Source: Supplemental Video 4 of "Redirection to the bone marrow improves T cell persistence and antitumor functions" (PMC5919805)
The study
The authors transduce mouse CD8+ T cells with a retroviral vector carrying the chemokine receptor CXCR4 plus GFP, or with a control vector carrying GFP alone, transfer them into mice, and test how CXCR4 affects where the cells go and how they behave.

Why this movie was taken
It is one of four videos of transferred T cells in the skull (calvarial) bone marrow of living mice; two show CXCR4-transduced cells and two, including this one, show control cells (GFP vector only). The two cell types were injected into separate, nonirradiated Rag1-knockout mice and filmed by intravital confocal microscopy 8 weeks later. Green: GFP-positive transferred T cells. Red: PE-conjugated anti-CXCL12 antibody, injected intravenously 15 min before imaging, marking CXCL12+ cells associated with the vasculature. Blue: Cy5-dextran, injected intravenously to show blood vessels. A grey signal is also visible; the legend does not say what it is. Single panel, 60 frames over 30 min (about 30 s per frame if evenly spaced). No clock or scale bar is printed.

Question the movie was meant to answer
How do control T cells move, or not move, within the bone marrow, including in relation to vessels and CXCL12+ cells?

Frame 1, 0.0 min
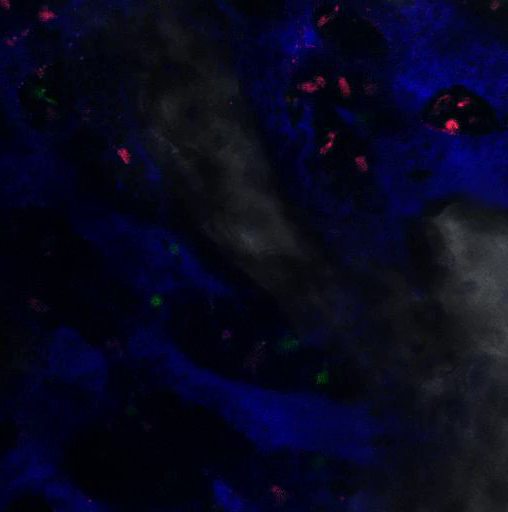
Calvarial bone marrow is a soft tissue of stromal and blood-forming cells packed between bone and threaded by wide, thin-walled sinusoids. Here dextran fills broad, branching vessels, and the textured grey regions alongside are probably bone matrix, though the legend does not identify them. In marrow generally, perivascular stromal cells and endothelium produce CXCL12, which retains and guides cells bearing CXCR4. The vector-only CD8+ T cells carry just their endogenous CXCR4, so they give the baseline for movement without added receptor. Rag1-knockout hosts make no T or B cells of their own, so after 8 weeks these are persisting transferred cells or their progeny.

The T cells are sparse: about half a dozen are clear, with a few fainter ones probably at other depths. Two compact, rounded cells lie at or over a dextran-filled vessel, and two more sit in the dextran-poor space between a large sinusoid and the grey matrix. Another, in a separate dark pocket, lies between two weakly labelled CXCL12+ spots and extends a thin process whose end comes close to one of them, suggesting polarisation and possibly contact. The brightest cells binding anti-CXCL12 cluster elsewhere, in dextran-poor islands bordered by vessels; their granular label could partly reflect antibody uptake. Most T cells are therefore not touching the brightest CXCL12+ cells, but one optical plane cannot settle contact, nor one frame motility.

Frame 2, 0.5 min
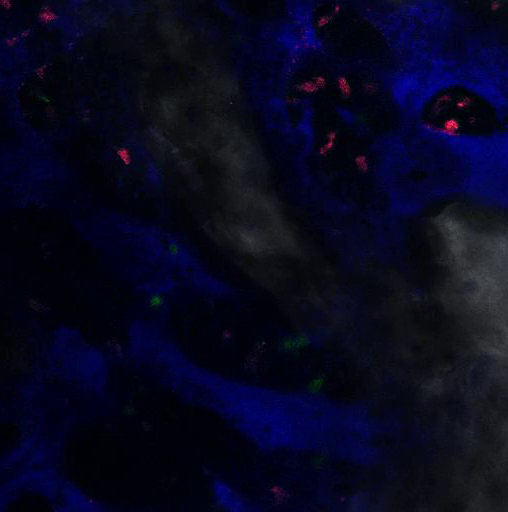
Some control T cells are already crawling, while others hold their place. Of the two in the dextran-poor space beside the large sinusoid, one has shifted by roughly half a cell body toward the vessel and changed from compact to elongated. Its neighbour near the grey matrix has also lengthened and shifted slightly the other way, away from the sinusoid. The CXCL12+ cells and vessel outlines stay in register, so this is not tissue drift. Stretching along the direction of travel fits amoeboid crawling, in which actin pushes the front forward and myosin contracts the rear, though neither is labelled here. The differing directions give no sign of a shared pull toward vessels.

The two T cells at or over the smaller vessel barely move and may be adherent, since free cells in flowing blood would probably have been swept away. In the separate pocket, the polarised cell's body has faded, leaving its thin process; it probably moved out of the optical plane.

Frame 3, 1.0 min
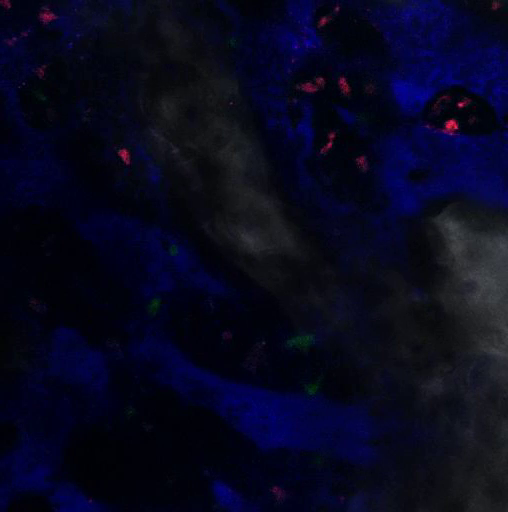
The two T cells between the large sinusoid and the grey matrix keep their headings for a second interval, so their crawling has some short-term persistence. The lower one edges further toward the sinusoid with a narrow end trailing behind it, while its neighbour advances slightly along the matrix side and becomes wedge-shaped. Each covers only a fraction of a cell body, fitting slow amoeboid movement within the tissue, although two steps cannot separate directed migration from a persistent random walk.

One of the two vessel-associated cells that I described as barely moving now elongates and shifts toward the large sinusoid; the other stays compact and in place. That slow shape change argues for crawling on or beside the vessel wall rather than being carried by flow. A faint T cell also appears beside the upper grey region, probably entering the optical plane. The CXCL12+ cells hold position, as expected of resident cells, and none of the moving T cells is clearly approaching the brightest ones.

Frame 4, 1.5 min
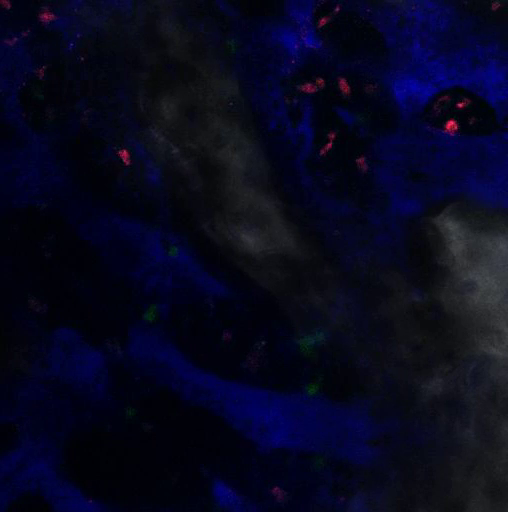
The T cells are now moving at different paces, which fits the stop-and-go crawling typical of T cells in tissue. The cell nearest the large sinusoid halts: its body stays put while the narrow trailing end is drawn in and it becomes compact again. That looks like rear retraction followed by a pause, and it shows that its earlier heading toward the vessel did not continue through this interval. Its neighbour keeps going toward the matrix and now overlaps a small, weakly dextran-filled patch beside the matrix. That patch was already there at 0.0 min, ahead of the advancing cell, so the T cell has reached it rather than taken up dye; it is probably a small vessel or an out-of-plane part of one, with the cell lying against, above or below it.

The elongated vessel-associated cell takes another step of about half a cell body toward the large sinusoid, while its compact partner remains parked. The CXCL12+ cells keep their shapes and places, and none of the clear T cells approaches the brightest ones, so this movement still shows no evident pull toward them.

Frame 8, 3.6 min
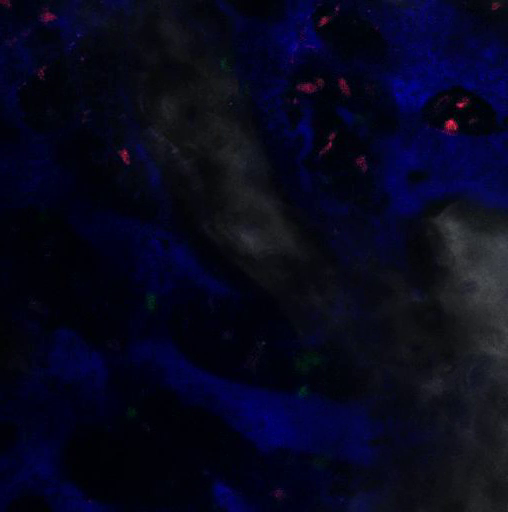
The T cells near the large sinusoid reverse or turn over these two minutes, so their early headings reflected short-term persistence rather than a sustained pull. The matrix-side cell rounds up and backs off toward the sinusoid by about a cell body, while the neighbour that had paused restarts and creeps along the sinusoid's margin. The dextran patch beside the matrix stays in place as the T cell withdraws from it. A fixed small vessel, or part of one at another depth, explains that best, and the cell's visit to it was brief.

The elongated vessel-associated cell also turns back, away from the large sinusoid. Its compact partner, long parked, vanishes within one interval, having either detached into the blood or moved out of focus. Beside the upper matrix, another cell crawls about a body length along the edge, briefly extending processes. The CXCL12+ cells hold position, and no clear T cell engages the brightest ones.

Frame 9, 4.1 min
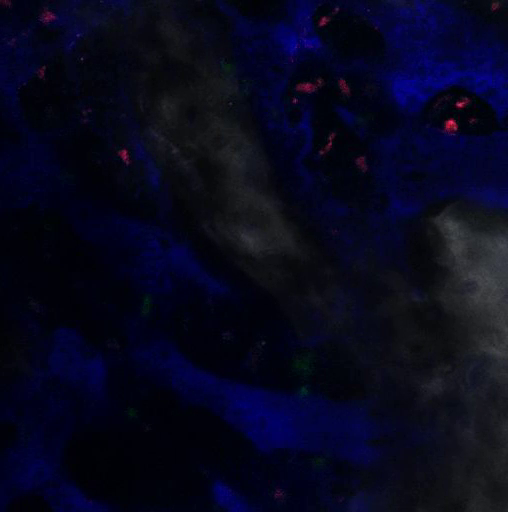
The control T cells keep crawling slowly, with changes of shape larger than their net displacement. The matrix-side cell contracts from a broad, irregular outline into a narrower body and shifts slightly along the sinusoid, while its neighbour at the sinusoid margin stays put. The two remain close without clear contact. The vessel-associated cell slims and takes a small step, well under a body length, consistent with local probing rather than transport by blood. The T cell beside the upper matrix holds its place and its GFP, so its crawl along the edge has paused. A trace of GFP also shows in the dextran-bearing space beside the main CXCL12+ cluster, too weak to call an arriving cell.

In the wide vessel beside the sharply outlined CXCL12+ pocket, dextran signal dims unevenly and a dark gap becomes less distinct. Passing blood cells exclude dextran and could cause the dimming, though scan-to-scan fluctuation is possible; the pocket's CXCL12+ cells stay sharp, arguing against a large focus shift or lasting leak. No clear T cell engages them.

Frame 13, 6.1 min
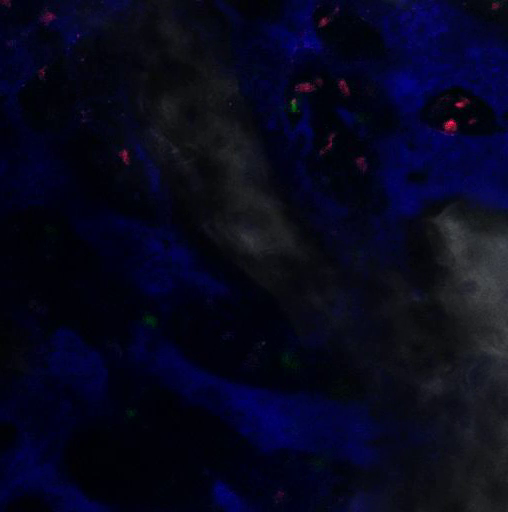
A control T cell crawls up to a CXCL12+ cluster beside a vessel, the first clear approach in this movie. From a faint trace in the dextran-bearing space outside the pocket, it shifts inward by about one body diameter while brightening, and by 5.1-5.6 min it lies against a small CXCL12+ spot; by 6.1 min it stretches to overlap it. Its inward movement with rising GFP fits a cell crawling in from a slightly different depth. The spot was in place before the T cell came, so it is a resident cell or process. The earlier matrix-edge cell is still visible at arrival, so this is a different cell. One approach cannot distinguish attraction from chance.

A second T cell, until now at the large sinusoid's margin, moves about two body diameters over the dextran-filled vessel while its GFP fades. Its slow steps are not transport by blood, and it leaves no dark hole in the dextran, so it probably crawls above or below the lumen, or along the wall. The vessel-associated cell rounds up yet moves about one body length to the sinusoid's margin, and the matrix-side cell drifts a similar distance. Another T cell stays parked.

The dark gap in the wide vessel stands out again at the same place, so a fixed structure or stuck cell now fits better than passing blood cells.

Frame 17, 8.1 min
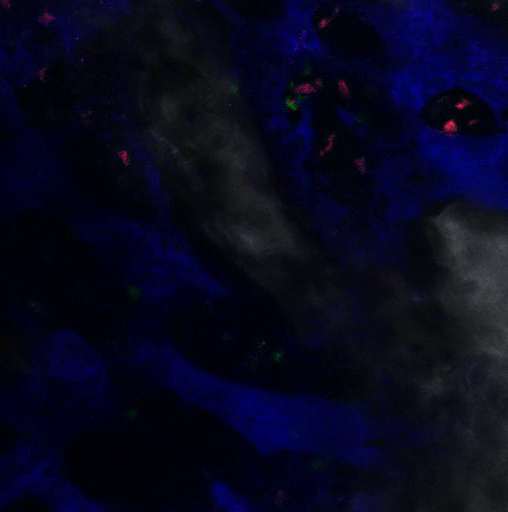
The T cell at the CXCL12+ cluster lingers there for the whole interval, which makes a passing encounter less likely. Its main body barely advances while GFP-positive projections reach along the underside of the larger CXCL12+ cell. By the end, GFP patches border that cell on two sides; the fainter, separate patch could be a second T cell entering the plane. Adhesion or local scanning would fit, but confinement beside the vessel would too. The small CXCL12+ spot, at its site before the T cell arrived, still overlaps it, so the cell is probably lying against a resident neighbour or process.

The vessel-associated cell hesitates, then reverses by roughly two body lengths away from the large sinusoid, so arriving there did not retain it. The T cell that crawled over that sinusoid advances a little more and then stops, faint, over the dextran-filled lumen. The matrix-side cell rounds up and creeps along the sinusoid until it lies beside a granular body carrying weak signal in both the CXCL12 and GFP channels, perhaps an autofluorescent phagocyte; no bright CXCL12+ cell is there. Another T cell stays parked. The dark gap persists throughout, losing only contrast in the last frame as the dextran around it dims, which still favours a fixed structure.

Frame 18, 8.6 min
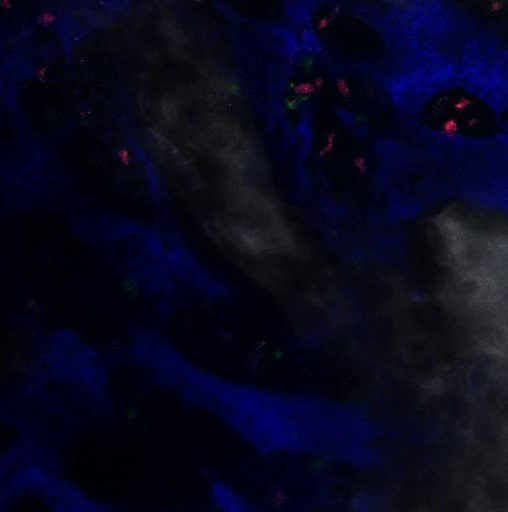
The T cell at the CXCL12+ cluster stays for another interval, changing shape without leaving, so its behaviour looks more like local probing than passage. Its main body remains under the larger CXCL12+ cell while its GFP dims and becomes more even, and the small CXCL12+ spot still sits within its outline. A small GFP patch at that cell's side sharpens, and the fainter patch beyond it grows and shifts slightly outward. That independent change modestly favours a second T cell moving into the plane, though a process linked at another depth is possible.

The vessel-associated cell continues its retreat from the large sinusoid by under a body length and fades, probably sinking out of focus. The matrix-side cell and the parked cell hold position.

Around the sharply defined CXCL12+ pocket, dextran brightens on one side and dims on the other. Shifting blood-cell content could do this, but so could scan fluctuation; nothing indicates a leak.

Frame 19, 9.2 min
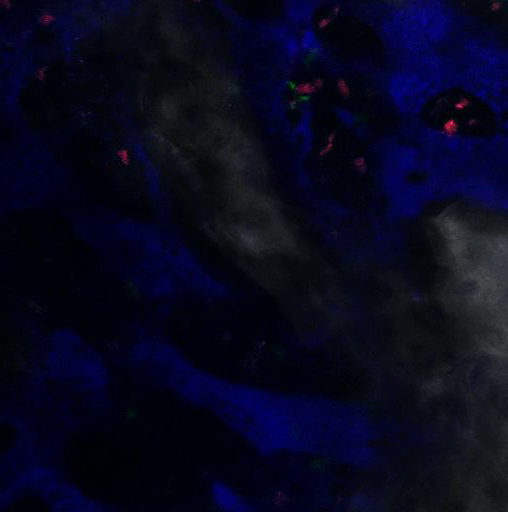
The T cell at the CXCL12+ cluster is remodelling while staying in place. The broad part of its body thins to a narrow GFP streak along the underside of the larger CXCL12+ cell, as the patch at that cell's side brightens and spreads. A T cell shifting its volume around its neighbour would look like this, though tilting through the optical plane could too. The end that overlapped the small CXCL12+ spot loses most of its GFP, and the spot dims with it. Because that spot occupied the same place before the T cell came, a small shift of both out of focus explains the shared dimming better than label carried by the T cell. The fainter patch beyond edges outward again, still consistent with a second T cell.

The vessel-associated and matrix-side cells nearly disappear, probably by changing depth, while the parked cell stays.

The dark gap stands out again at the same site as the surrounding dextran brightens, so a fixed structure or lodged cell still fits best.

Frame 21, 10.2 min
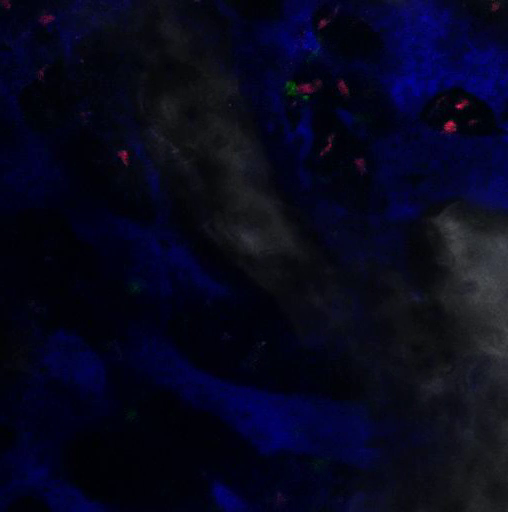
The T cell at the CXCL12+ cluster draws its body together without leaving. The GFP patch at the side of the larger CXCL12+ cell swells into a rounded mass within one interval and then holds, while the streak beneath shrinks to a small remnant. That reciprocal change fits one cell pulling in an extension and moving its volume to a new position, although tilting through the focal plane could contribute. The small CXCL12+ spot stays faintly visible where the GFP has withdrawn, as expected of a separate resident cell or process. The patch beyond narrows and edges outward, consistent with a second T cell departing.

The vessel-associated cell reappears, compact, close to where it faded, which supports a change of depth rather than loss into the blood. The matrix-side cell drops out of view, while the parked cell stays. The dark gap again loses contrast as dextran around it dims, so it tells us nothing new.

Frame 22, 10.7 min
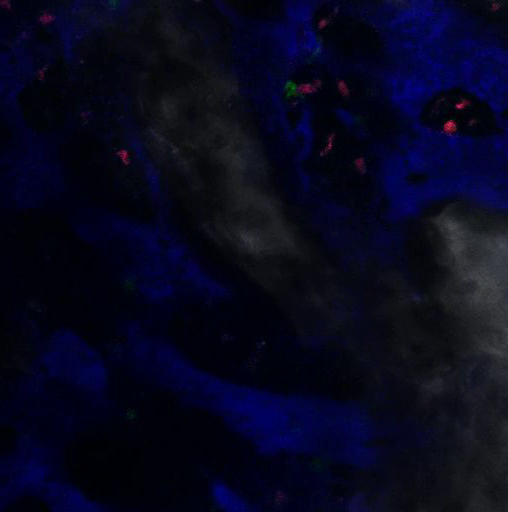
The T cell at the CXCL12+ cluster has nearly finished drawing itself together and now sits as a compact body against one end of the larger CXCL12+ cell. The GFP remnant beneath that neighbour almost disappears while the rounded mass holds its place. This supports retraction of an extension, although tilting out of the optical plane could still contribute. The T cell has now stayed at this site for over four minutes, changing shape more than position. That fits a pause or local adhesion, but apposition in one plane does not show that CXCL12 signalling holds it there.

The vessel-associated cell shifts slightly and dims, while the parked T cell stays put. Faint GFP appears at the edge of the field near the upper matrix, possibly another T cell entering the plane.

The dark gap in the wide vessel sharpens at its old site as the surrounding dextran brightens, again favouring a fixed structure or lodged cell over a passing one.

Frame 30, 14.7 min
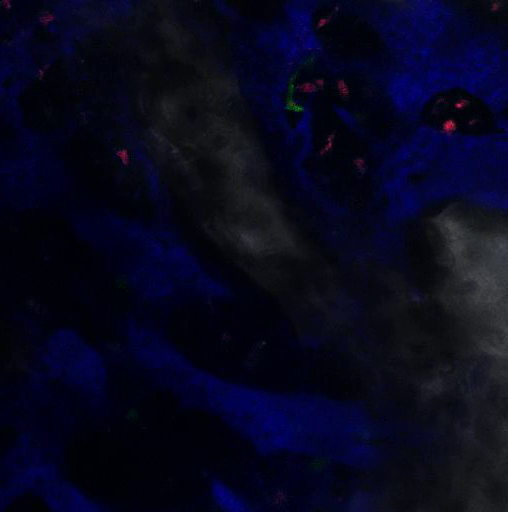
The T cell at the CXCL12+ cluster re-extends instead of leaving, so its compact state was a pause. From 11.2 min its rounded body stretches at both ends into a crescent along the vessel-side edge of the dark pocket. By 14.7 min it has a broad, bright lower foot and a thin arc curving past the larger CXCL12+ cell, spanning roughly three to four times the width of a rounded T cell. Because the arc grew outward rather than staying behind, it is an extension and not simply a lagging rear, though most GFP gathers in the foot, which may be the dominant front. The narrow space beside the vessel probably guides both. The foot again covers the small CXCL12+ spot, supporting a separate resident structure there. At the end the arc meets the faint outer patch, which until about 14 min was separate and nearly still, so one stretched cell or two touching cells are both possible.

A bright, round T cell appears near the opposite marrow edge at 11.2 min only. Passage in blood would fit, as would crossing the focal plane. The vessel-associated cell creeps roughly two-thirds of a body length further from the large sinusoid as it dims, and the parked cell stays, with no approach to CXCL12+ cells.

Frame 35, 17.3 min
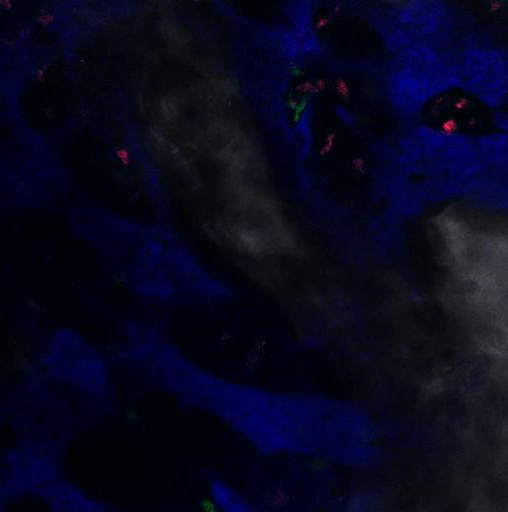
The T cell at the CXCL12+ cluster redirects its leading end rather than crawling away. Its lower foot first curls inward beneath the larger CXCL12+ cell, then from about 16.3 min sends a narrow tip downward into the dextran-free wedge beside the vessel, while the body above becomes forked. Trying one direction and then another looks like actin-driven probing of a tight perivascular space, with the vessel wall probably channelling the tip. The tip advances less than a body length.

The upper GFP patch is nearly continuous with the arc until 15.8 min, then appears separate. A single stretched cell whose middle thins or leaves the plane would explain this, so I now lean further from a second T cell, though two touching cells remain possible.

Another T cell enters at the field edge from 16.3 min, beside a narrow vessel, and grows brighter over successive frames, which suggests crawling rather than transport by blood. The two dim T cells and the CXCL12+ cells hold position.

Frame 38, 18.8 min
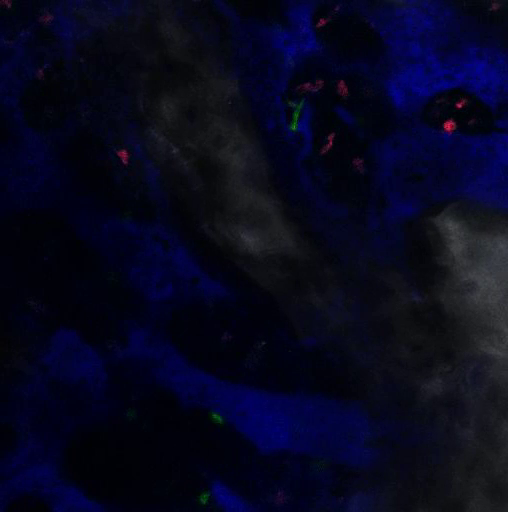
The T cell at the CXCL12+ cluster commits to its downward tip and gathers behind it. By 18.3 min its forked body has become a straight, bright rod along the wall of the dextran-free wedge, with one short side branch left. The fork closing as the rod brightens looks like branches being pulled in behind a new front. The upper GFP patch has almost gone, but it drifted away from the rod as it faded instead of being drawn toward it. Retraction into this cell therefore does not explain its loss well; a second T cell or a detached-looking process sinking out of focus fits at least as well. The tip advances only slightly, then stalls by 18.8 min. The rod now lies mostly below the larger CXCL12+ cell, so their apparent contact has shrunk.

Another T cell appears at the large sinusoid's margin, faint at 18.3 min and bright and elongated at 18.8 min. Brightening in place fits rising into focus beside or on the vessel wall better than transport by blood. The field-edge cell creeps inward beside its narrow vessel, supporting crawling. The dim vessel-associated cell creeps on by about a third of a body length, while the parked cell and the CXCL12+ cells stay put.

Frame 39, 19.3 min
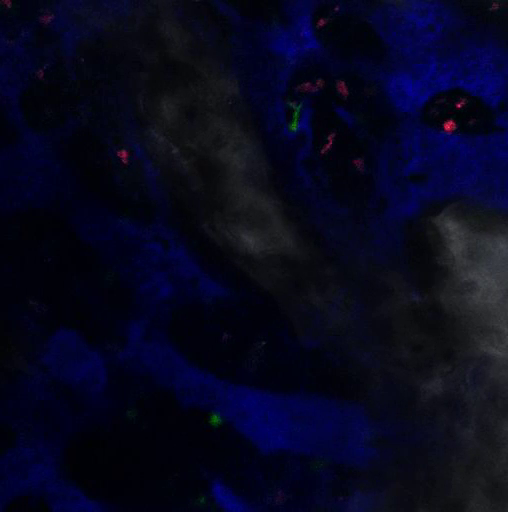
The T cell at the CXCL12+ cluster is still stalled, with its tip no further into the wedge beside the vessel. Its upper end shortens slightly into a small fork, while the lower end broadens a little. Continued rear retraction without protrusion would look like this and fits a pause in a tight space, but the change is small. The cell remains just below the larger CXCL12+ cell, with no clear renewed contact.

The T cell at the large sinusoid's margin rounds up almost in place, so its elongation did not lead to a crawling step. It may be pausing against the vessel wall or turning on end to the optical plane.

The field-edge T cell fades sharply while the narrow vessel beside it stays distinct. It therefore probably changed depth on its own, and its inward crawl cannot be followed further. The two dim T cells and the CXCL12+ cells hold position.

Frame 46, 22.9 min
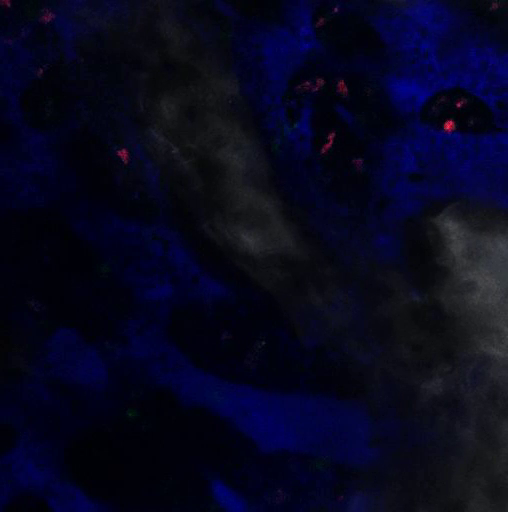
The T cell at the CXCL12+ cluster ends its pause and withdraws, so its roughly 14-minute stay was temporary. By 19.8 min its upper end thins as cytoplasm gathers in the lower foot. The foot then turns outward, away from the CXCL12+ cells, and draws out into a thin, fading streak. Rear retraction feeding a redirected front fits crawling along the vessel, mostly at another depth. The neighbouring CXCL12+ cells stay sharp and the parked T cell keeps its GFP, which argues against a general focus shift or bleaching. Endogenous CXCR4 may have slowed this control cell, but nothing here held it permanently.

The T cell at the large sinusoid's margin does not vanish: between 20.3 and 21.9 min it moves just over a body diameter from the margin over the dextran-filled vessel, losing most of its GFP signal, and then stops. This repeats the crossing seen near 4-7 min. The dextran beneath it is not displaced, so it probably lies above or below the lumen, or along the wall, and entry into the blood is unproven. The vessel-associated cell creeps a further two-thirds of a body length away from that sinusoid and halts by about 21.4 min. Faint GFP returns from 20.8 min in the dextran-poor pocket where a polarised T cell lay at the start, then weakens.

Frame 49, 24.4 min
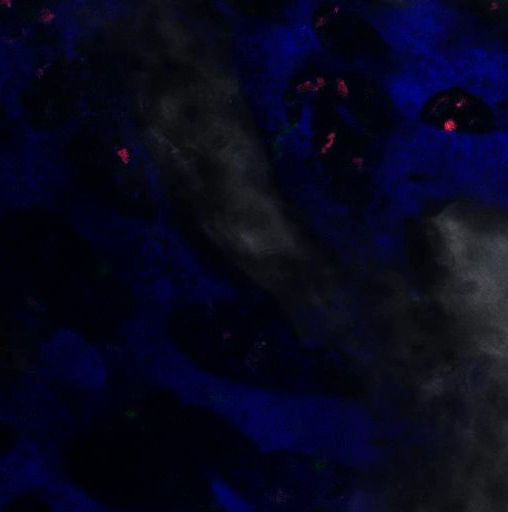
The T cell that left the CXCL12+ cluster lingers beside the vessel. Its faint GFP persists just outside the dextran-poor pocket, and by 23.9-24.4 min it lines up as a thin streak pointing away from the CXCL12+ cells. A cell lying mostly at another depth, with only an edge or process crossing the plane, would look like this. A signal this weak cannot show whether it is still crawling.

The T cell that crawled over the large sinusoid stays where it stopped, faint but steady over the dextran-filled lumen. A free cell in flowing blood would probably not hold one position, so it is more likely attached to the wall or lying just above or below it. The parked T cell also stays compact in place, and the CXCL12+ cells hold position, so none of these T cells approaches them.

Dextran has begun to dim in the large sinusoid, by about a sixth over this interval, while the wide vessel near the CXCL12+ cells keeps its signal. Dye clearing from the circulation should affect both, so a local change of depth or of dye delivery is more likely; a shift in depth would also make T cells harder to follow.

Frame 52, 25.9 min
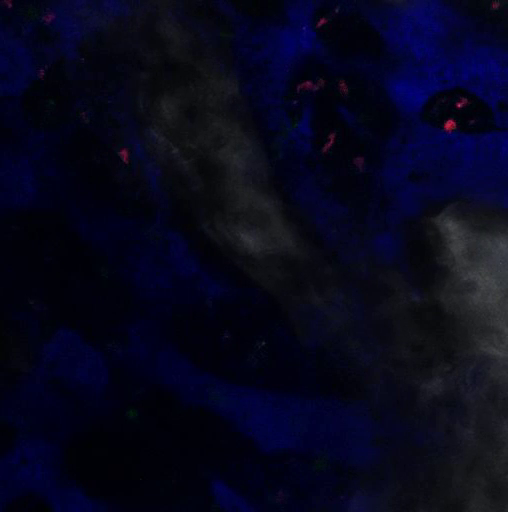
The T cell beside the vessel still does not return to the CXCL12+ cluster. Its thin streak breaks up over this interval, leaving a faint GFP speck at the pocket's edge and only a trace beyond. The cell may be drawing in a process or sinking further out of plane, and with so little signal I cannot call this crawling.

The parked T cell keeps its compact shape and place, so its pause continues away from bright CXCL12+ cells, and the T cell over the large sinusoid also stays where it stopped. Very faint GFP shows beside the upper matrix and persists in the pocket on its other side, too weak to identify as moving T cells.

CXCL12 label changes in several places at once: in the sharply defined pocket a side streak fades and a neighbouring spot enlarges by 25.4 min, while cells on both sides of the matrix lose about half their label without moving. Dextran in the large sinusoid keeps falling too. Such widely separated changes in the same minute and a half fit a slight shift in imaging depth better than many perivascular cells reshaping together.

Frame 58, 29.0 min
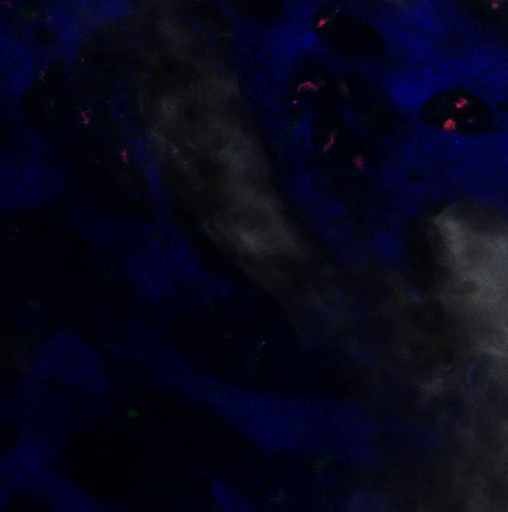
The control T cells in focus have gone quiet. The parked cell keeps its compact shape and place for another three minutes, away from bright CXCL12+ cells, so pausing here does not require contact with them. The T cell over the large sinusoid also stays in place, faintly. The T cell that left the CXCL12+ cluster leaves only a weak GFP trace at the vessel side of the pocket, with no renewed extension. It probably remains mostly at another depth, and the other faint GFP patches show no clear steps.

A small CXCL12+ spot beside the curved CXCL12+ cell sharpens from about 26.4 min and persists without obvious GFP over it. It lies where a spot stood before the T cell arrived, so it fits a resident cell or process, not label carried by the T cell.

Several CXCL12+ cells on both sides of the matrix keep losing label in place, one neighbouring spot strengthens, and dextran in the large sinusoid falls further. This looks like a continuing slight shift in depth, so the quiet of these minutes may partly reflect crawling cells lying outside the plane.

